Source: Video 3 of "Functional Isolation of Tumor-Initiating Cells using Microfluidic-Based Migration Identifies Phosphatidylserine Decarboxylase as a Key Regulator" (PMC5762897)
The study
The authors load human breast cancer cells (SUM159 and MDA-MB-231) into a microfluidic chip, sort them by migration towards serum, and test what phosphatidylserine decarboxylase (PISD), a mitochondrial enzyme, does in them.

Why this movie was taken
Videos 2 and 3 are cited together for the migration of SUM159 and MDA-MB-231 cells stably expressing PISD-mCherry or, as control, mCherry alone. The caption and frames do not say which line or genotype this is. It is a single grey transmitted-light view, with no fluorescence colour shown. Parallel migration channels (30 µm wide, 5 µm high, 1 mm long) run upwards from a wider main channel at the bottom, probably the loading channel. In the assay, cells start at the channel entrances and serum is added in the central channel at the far end. The printed clock runs from 00:00 to 23:00, probably hours:minutes; the screen-recorded timeline below does not clearly match it. The white scale bar has no stated length.

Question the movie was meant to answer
Do the cells enter and move along the channels, how far, and how does their shape change?

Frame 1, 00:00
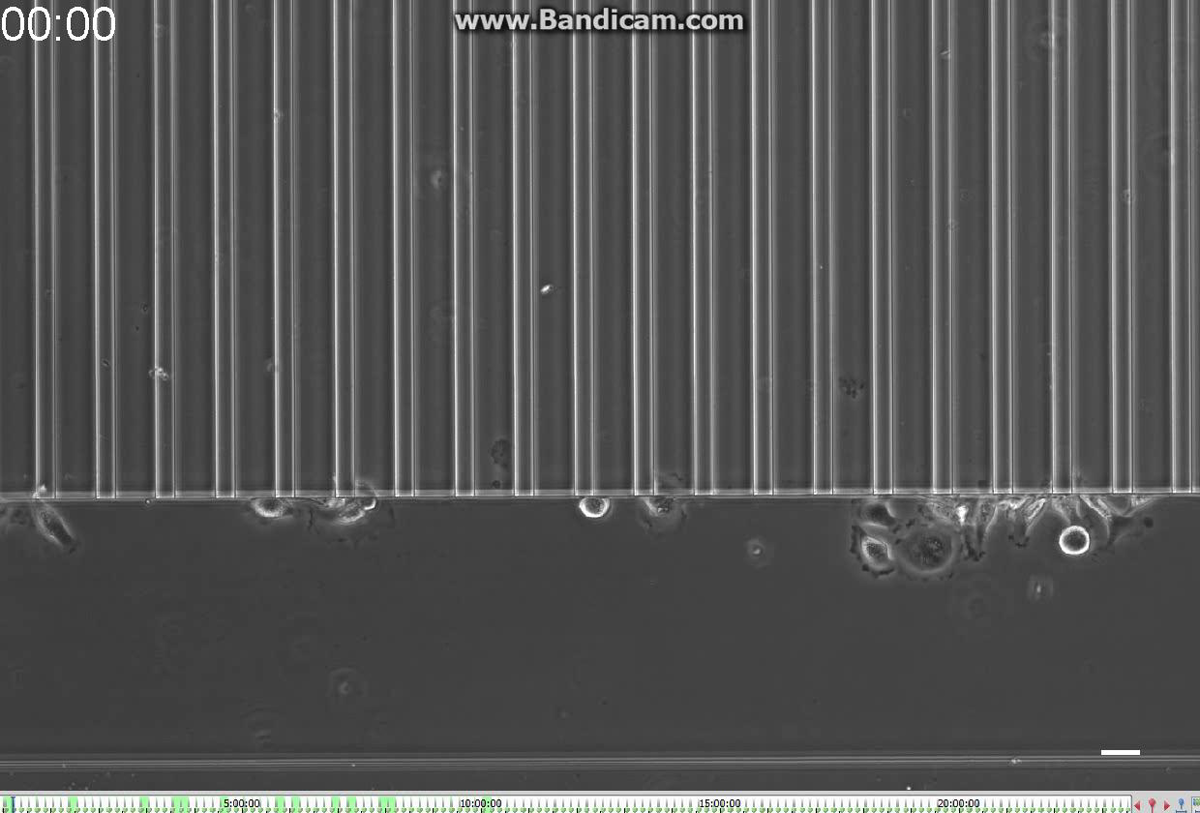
These are human breast cancer cells of an unstated line and genotype, waiting at the mouths of channels only 5 µm high. To crawl in, a cell has to push out an actin-driven front, grip the surface, pull its rear forward with actomyosin and flatten its body and nucleus under the low roof. Serum at the far end should supply growth factors and other attractants that bias protrusion up the channel. The study asks whether PISD alters this behaviour. PISD makes phosphatidylethanolamine from phosphatidylserine in the inner mitochondrial membrane, so it could affect migration through mitochondrial shape or energy supply, though a grey transmitted-light view cannot show that.

At the start, no cell body is clearly inside a channel. The cells sit singly or in small groups along the entrance wall, with the largest group toward the right. Many have already attached: several are elongated, with tapered ends against the entrances, and one is broad and flat with dark, ragged edges, probably ruffling lamellipodia. Others are still thick and rounded, including a bright sphere that may be poorly attached or in mitosis. Faint texture just inside one entrance on the right could be a first protrusion. The cells are therefore adherent and probably already probing, but have not yet invaded.

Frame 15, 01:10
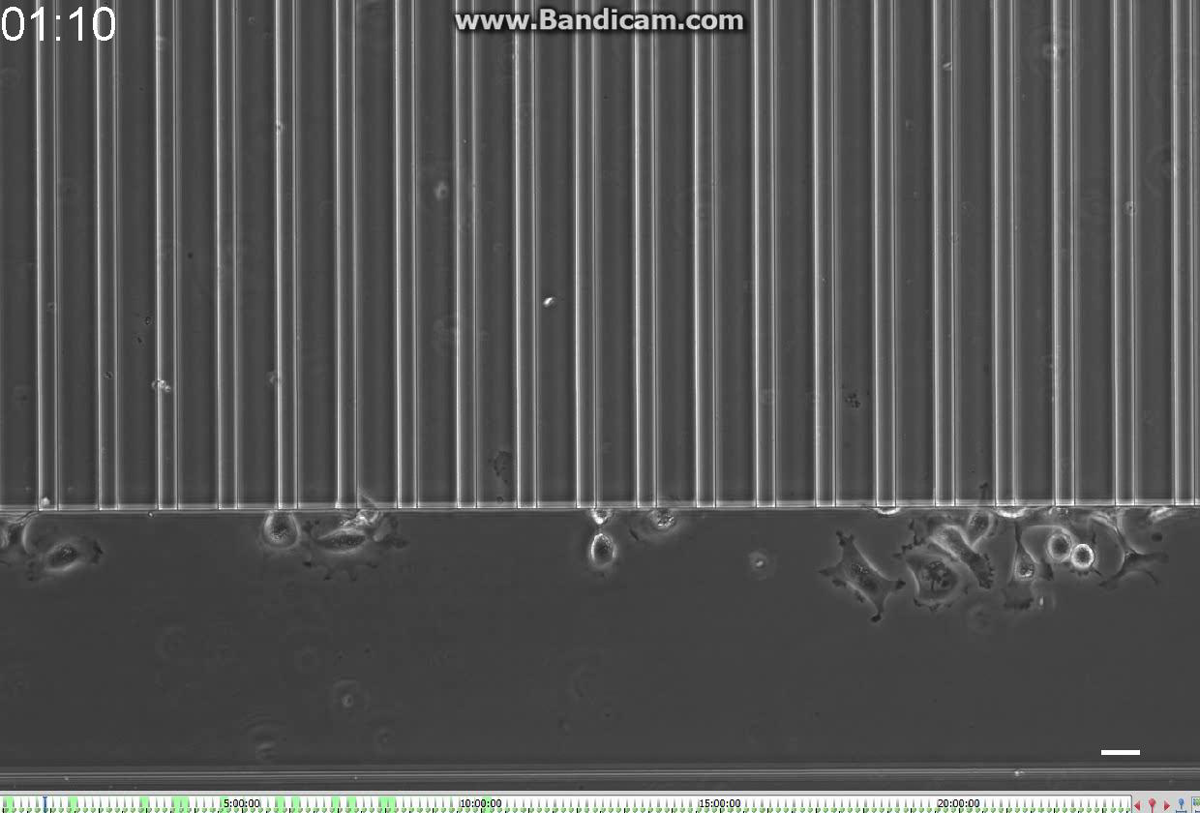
The cells are mostly spreading and dividing at the entrances rather than invading. The bright sphere in the right-hand group was in mitosis, not poorly attached: it is still round at 00:45, pinched at the waist at 00:50, and two touching round cells by 01:10. A contractile actomyosin ring presumably made that furrow. One daughter already looks less bright at its rim, so it may be starting to flatten and re-adhere. The lone round cell at a central entrance becomes two bodies by 00:50, one against the wall, probably a second division. The picture renews only every 20 to 25 printed minutes, while the recorder's own timeline advances about ten, so real intervals may be nearer 0.4 of the printed ones.

Neighbouring cells flatten and extend ragged, pointed edges, some away from the channels, so their protrusion is not yet uniformly biased toward serum. Near the right-hand group, small dark protrusions reach just inside entrances and change shape and extent, but no cell body follows. These fronts can evidently enter the low space; moving the thicker body and nucleus in may be the slower step.

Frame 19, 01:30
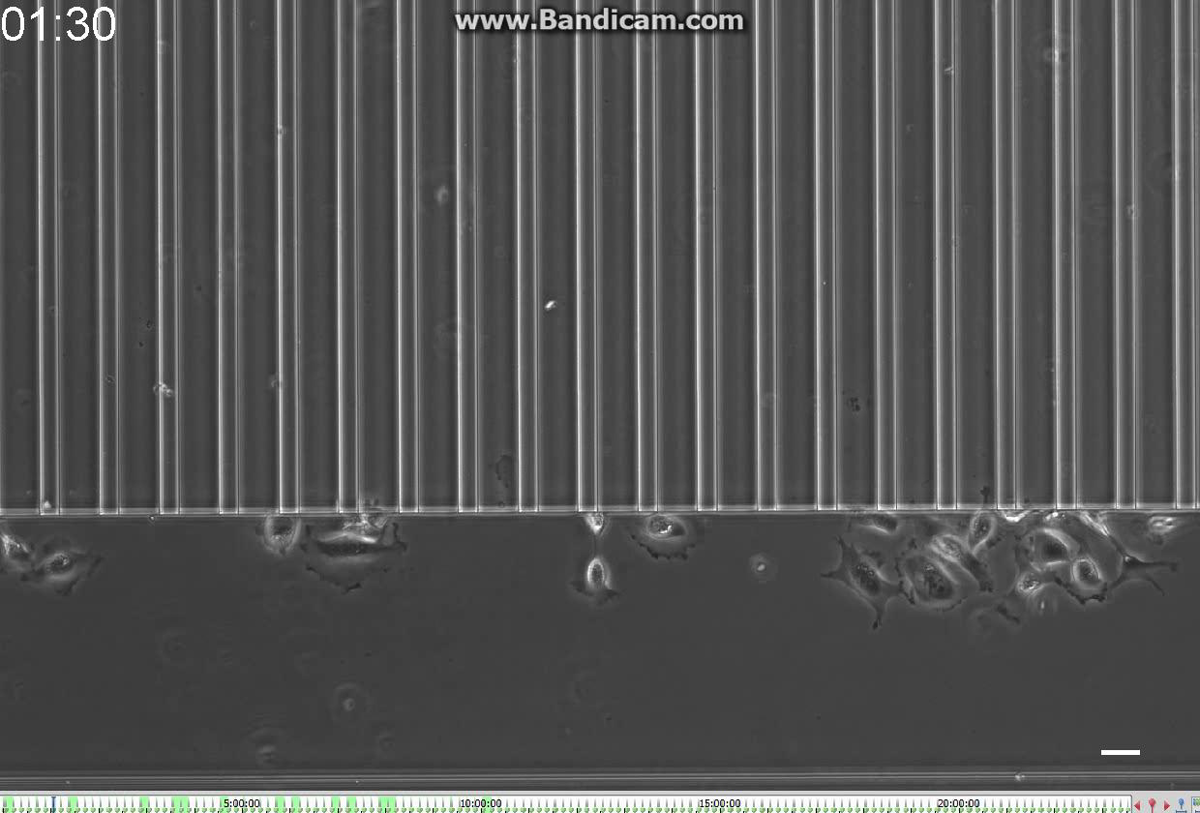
The newborn cells are leaving mitosis and re-adhering, while invasion has hardly advanced. In the right-hand group, the two daughters that were round and touching at 01:10 have both flattened by 01:30, the very next picture. One is now a broader, darker body, and the other keeps a raised centre beside a ragged skirt of lamella. Such prompt spreading fits the usual exit from mitosis, when cortical tension falls, integrin adhesions rebuild and Rac/Arp2/3-driven actin pushes out the edge.

At the central entrance, the lower of the two bodies has moved about half a channel width farther from its partner and formed a spread foot at its far end. A thin thread still runs between the two, probably the last intercellular bridge, which supports a division there. The neighbour to the right has fanned a scalloped lamella away from the channels, as has the spread cell in the left-centre group. Any serum gradient is therefore not yet directing these cells, or contact with the wall and neighbours outweighs it. The small dark protrusion inside one right-hand entrance persists with little net advance, and no cell body has followed.

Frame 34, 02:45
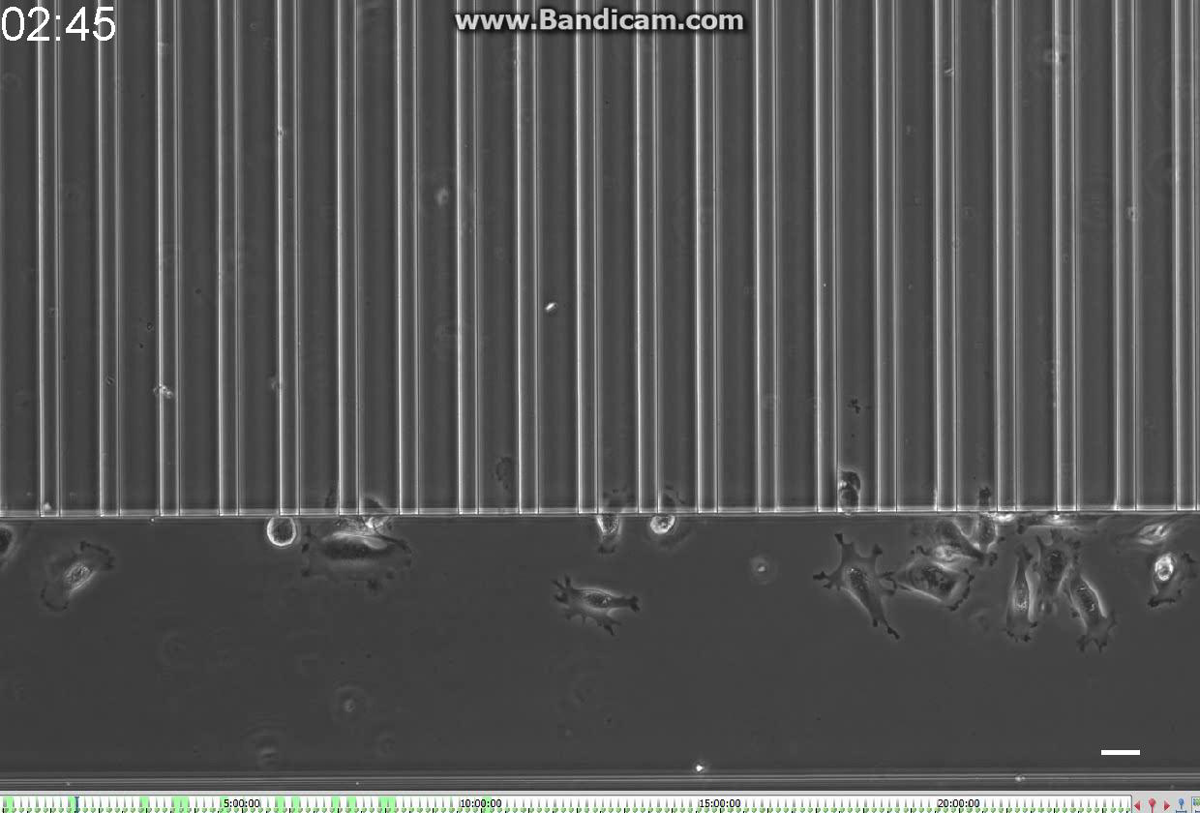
The first cell has now moved most of its body into a channel, so the low roof is passable quickly once a cell commits. At the left edge of the right-hand group, a cell lying along the wall is end-on to an entrance at 01:50, has pushed a front inside by 02:15, and by 02:45, one picture later, its thick body has followed, with the dark front about one channel width in and the rear near the mouth. This fits actin-led probing, then actomyosin pulling the body and probably the nucleus through. The wall-side daughter of the central division also sends a thin front into the channel beside it by 02:45, so a cell can begin invading soon after it is born.

Entry is not automatic: a wedge-shaped protrusion farther right is present at 02:15 and withdrawn by 02:45, and the older small protrusion stays put. A stretched cell beside that group also gave way to a compact one, probably by releasing its adhesions and recoiling. The lower central daughter crawled away from the channels and spread, so serum guidance remains weak or local. The cell at a left-hand entrance rounded into a bright sphere, possibly entering mitosis.

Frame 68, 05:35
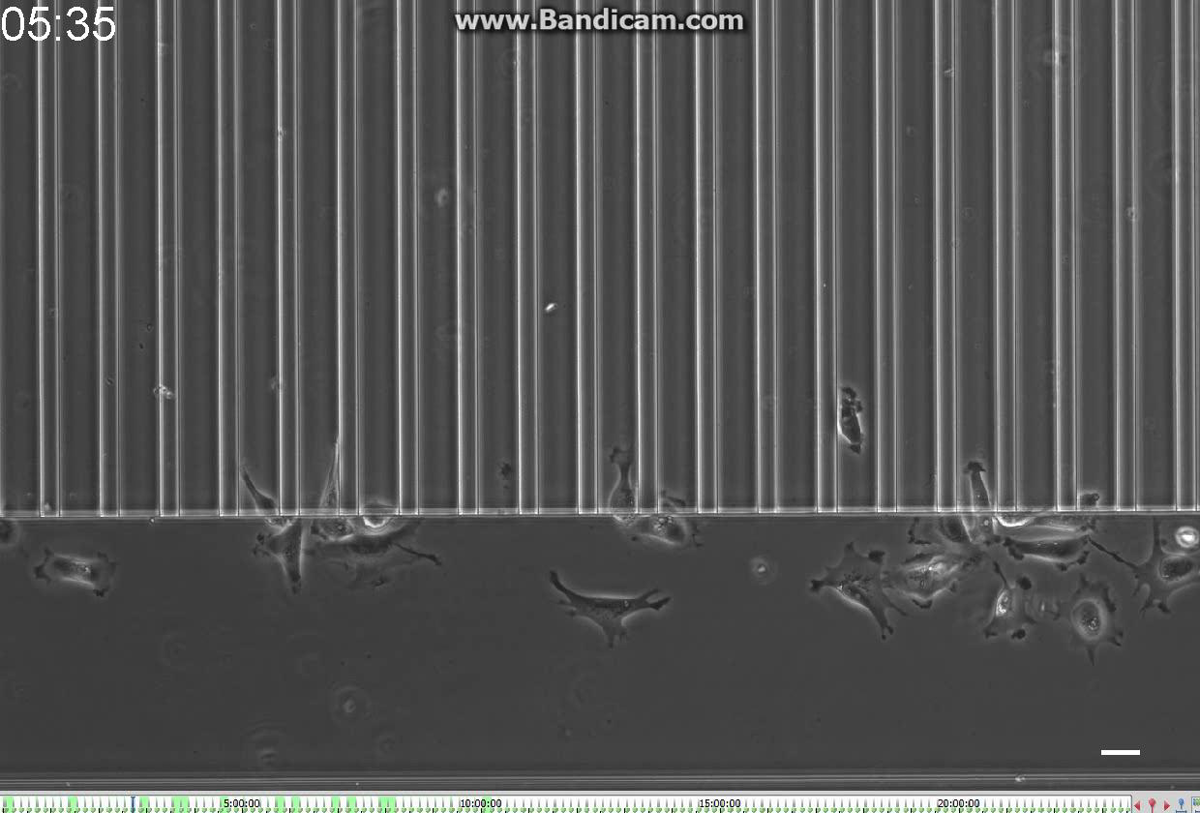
The leading cell is now crawling freely up its channel, in repeated stretch-and-contract steps. At 03:05 it is still near the mouth, with its dark front widened. It then stretches along one wall (03:35 to 04:05), gathers into a compact body clear of the entrance by 04:25, stretches again (04:45 to 05:10) and shortens by 05:35. Its front gains about two channel widths, roughly 20 µm/h by the printed clock or 50 µm/h by the recorder's timeline. This fits alternating actin-driven extension and actomyosin retraction of the rear, although no molecules are visible.

More cells are now committing. The wall-side daughter of the central division, now the central cell, has drawn most of its narrow body inside behind a blunt front, and the small right-hand protrusion that had stalled has lengthened to over one channel width. Farther right, a lamella spanning a channel shrank to a wall-hugging wedge, then a stub, so probing remains reversible.

The left-hand sphere was indeed mitotic: it became two bodies by 03:35, which then spread, and thin processes now reach into nearby channels. The lone central daughter stretched sideways without returning, so guidance still looks local.

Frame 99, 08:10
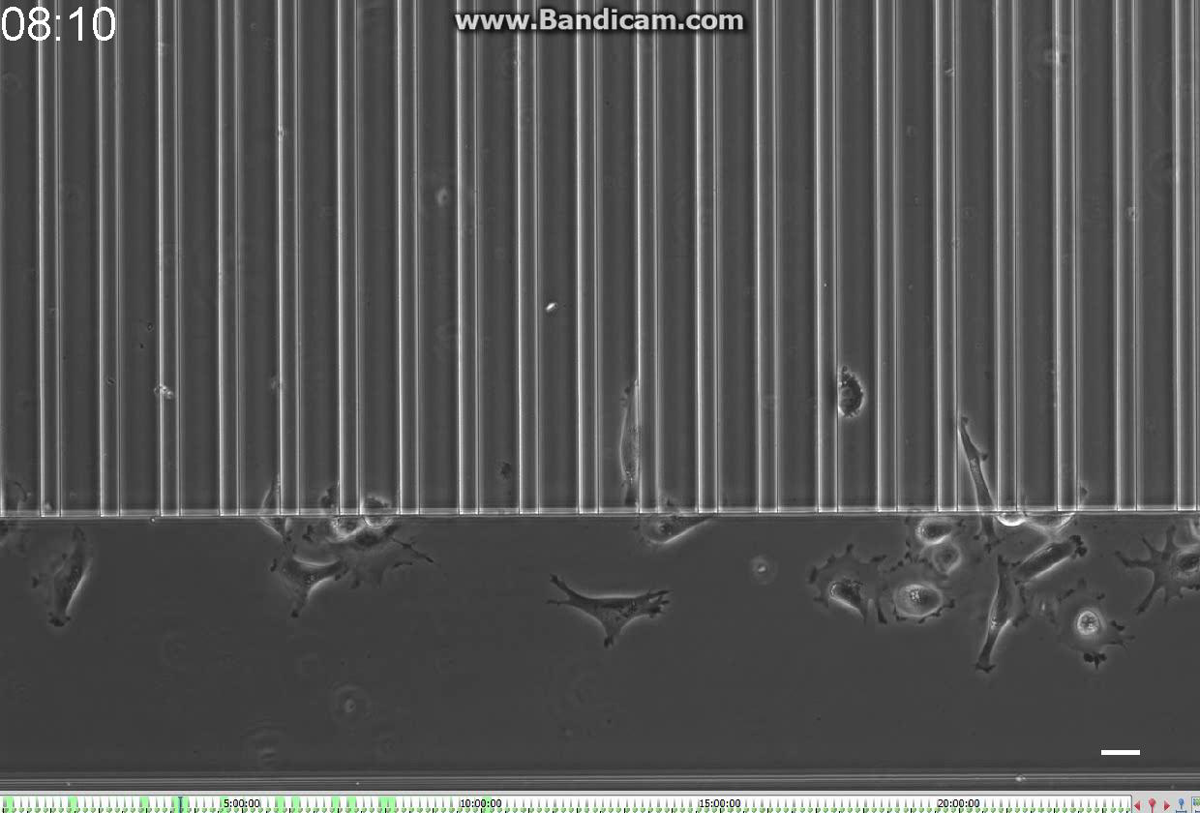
The channels now hold three committed cells, and the leader shows that ground gained can be lost. It first keeps climbing, its body about one channel width higher by 06:50. By 07:15 it has contracted into a block and slipped back about half a channel width; it then stretches along the wall again (07:45) and compacts (08:10). Net gain is little over half a channel width, roughly 7 µm/h by the printed clock, perhaps because front adhesions slip or the rear is slow to release.

The central cell has pulled its body fully inside by stretching thinly along one wall, its front gaining about 1.5 channel widths. The right-hand cell has gained about one, tapering toward a side wall with its rear still trailing to the mouth. Walls probably offer extra adhesion and help to polarise these cells.

Elsewhere commitment stays reversible: the left-hand processes shorten and re-extend, and the far-right wedge regrows, then shrinks. In the main channel, one cell elongates away from the entrances and the lone central daughter barely moves, so any attraction seems weak there. Several right-hand cells have thicker, brighter centres, but none has clearly divided.

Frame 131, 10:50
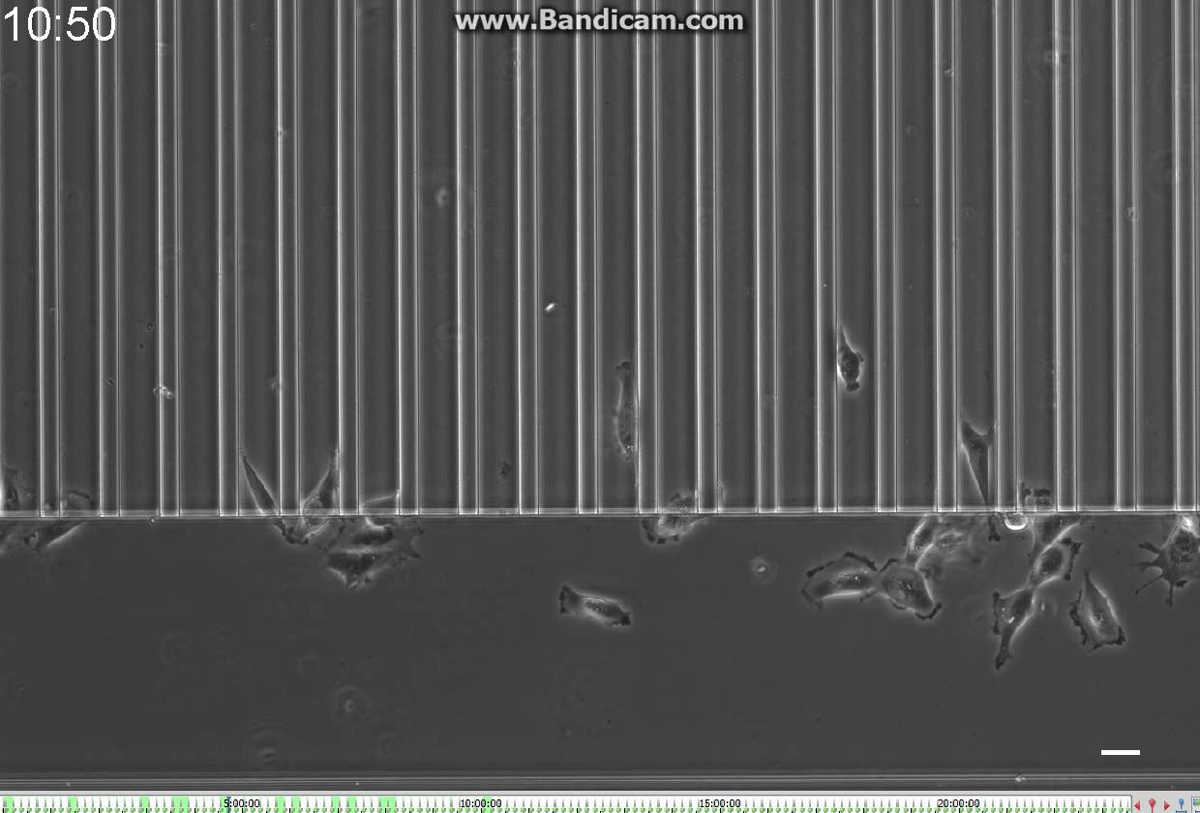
The committed cells are now mostly bringing their bodies and rears forward, with less gain at the front. The right-hand cell shows this best: its tip makes no net advance, but its tail leaves most of the main channel and its body broadens behind a front that touches both walls. The central cell's rear also moves up from the mouth while its front gains only about half a channel width. Rear adhesion release and actomyosin contraction probably drive both. The leader rounds up, spreads across its channel and slips back slightly (08:35 to 09:30), then repolarises along one wall and climbs about one channel width by 10:50; its net gain is three-quarters of a width.

New entries begin on the left. A cell at the left edge of the field has part of its body inside by 09:55, and an isolated main-channel cell crawls to an entrance and ruffles inside by 10:50. The left-centre group sends two tapered processes well over a channel width in, though the bodies stay at the wall. Farther right, a protrusion appears by 09:00, is gone by 09:30, and another has formed by 10:50.

The lone daughter's arms collapse between 09:30 and 09:55 with little travel, suggesting adhesion release and recoil. One bright-centred right-hand cell flattens without dividing.

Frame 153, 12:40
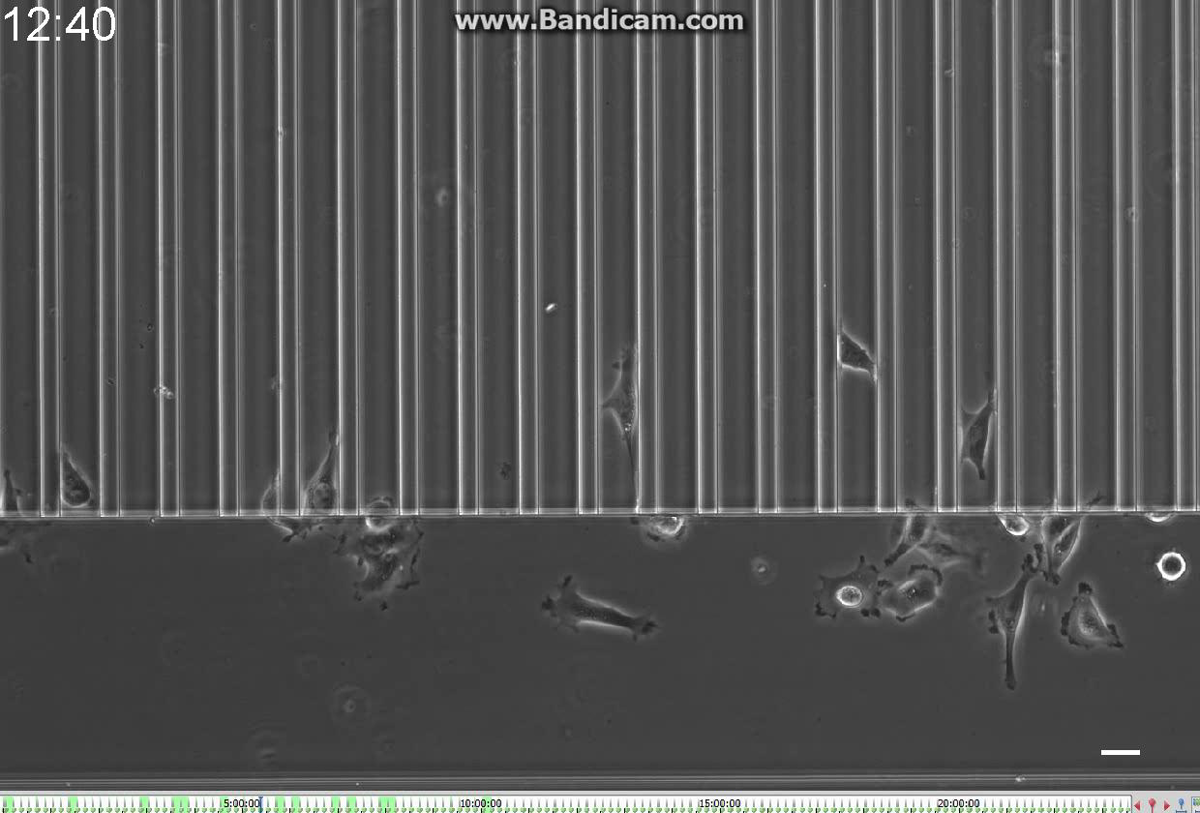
Invasion is widening as more cells enter, while the leader has practically stalled. The leader stretches along one wall (11:10), contracts into a block spanning the channel (11:40 to 12:10), then braces diagonally between both walls, its front no farther up. Its extensions are being lost at each contraction, probably because grip at the front is weak or polarity is being reset. The right-hand cell does better: it frees its tail from the mouth by 11:10, then extends up the opposite wall, its front gaining about three-quarters of a channel width. The central cell gains little and ends with a thin tail reaching back toward the entrance.

On the left, one long probe retracts, but the neighbouring cell brings much of its body inside. The far-left cell that had crawled up from the main channel enters by 11:40 and is clear of the mouth by 12:40, so a free cell can find a channel and enter it.

The spiky far-right cell becomes a bright sphere by 12:40, probably rounding for mitosis, although detachment is possible. A cell in the right-hand group also rounds its centre within a residual skirt. A neighbour that contracted similarly at 12:10 has already respread, so such rounding can be reversible.

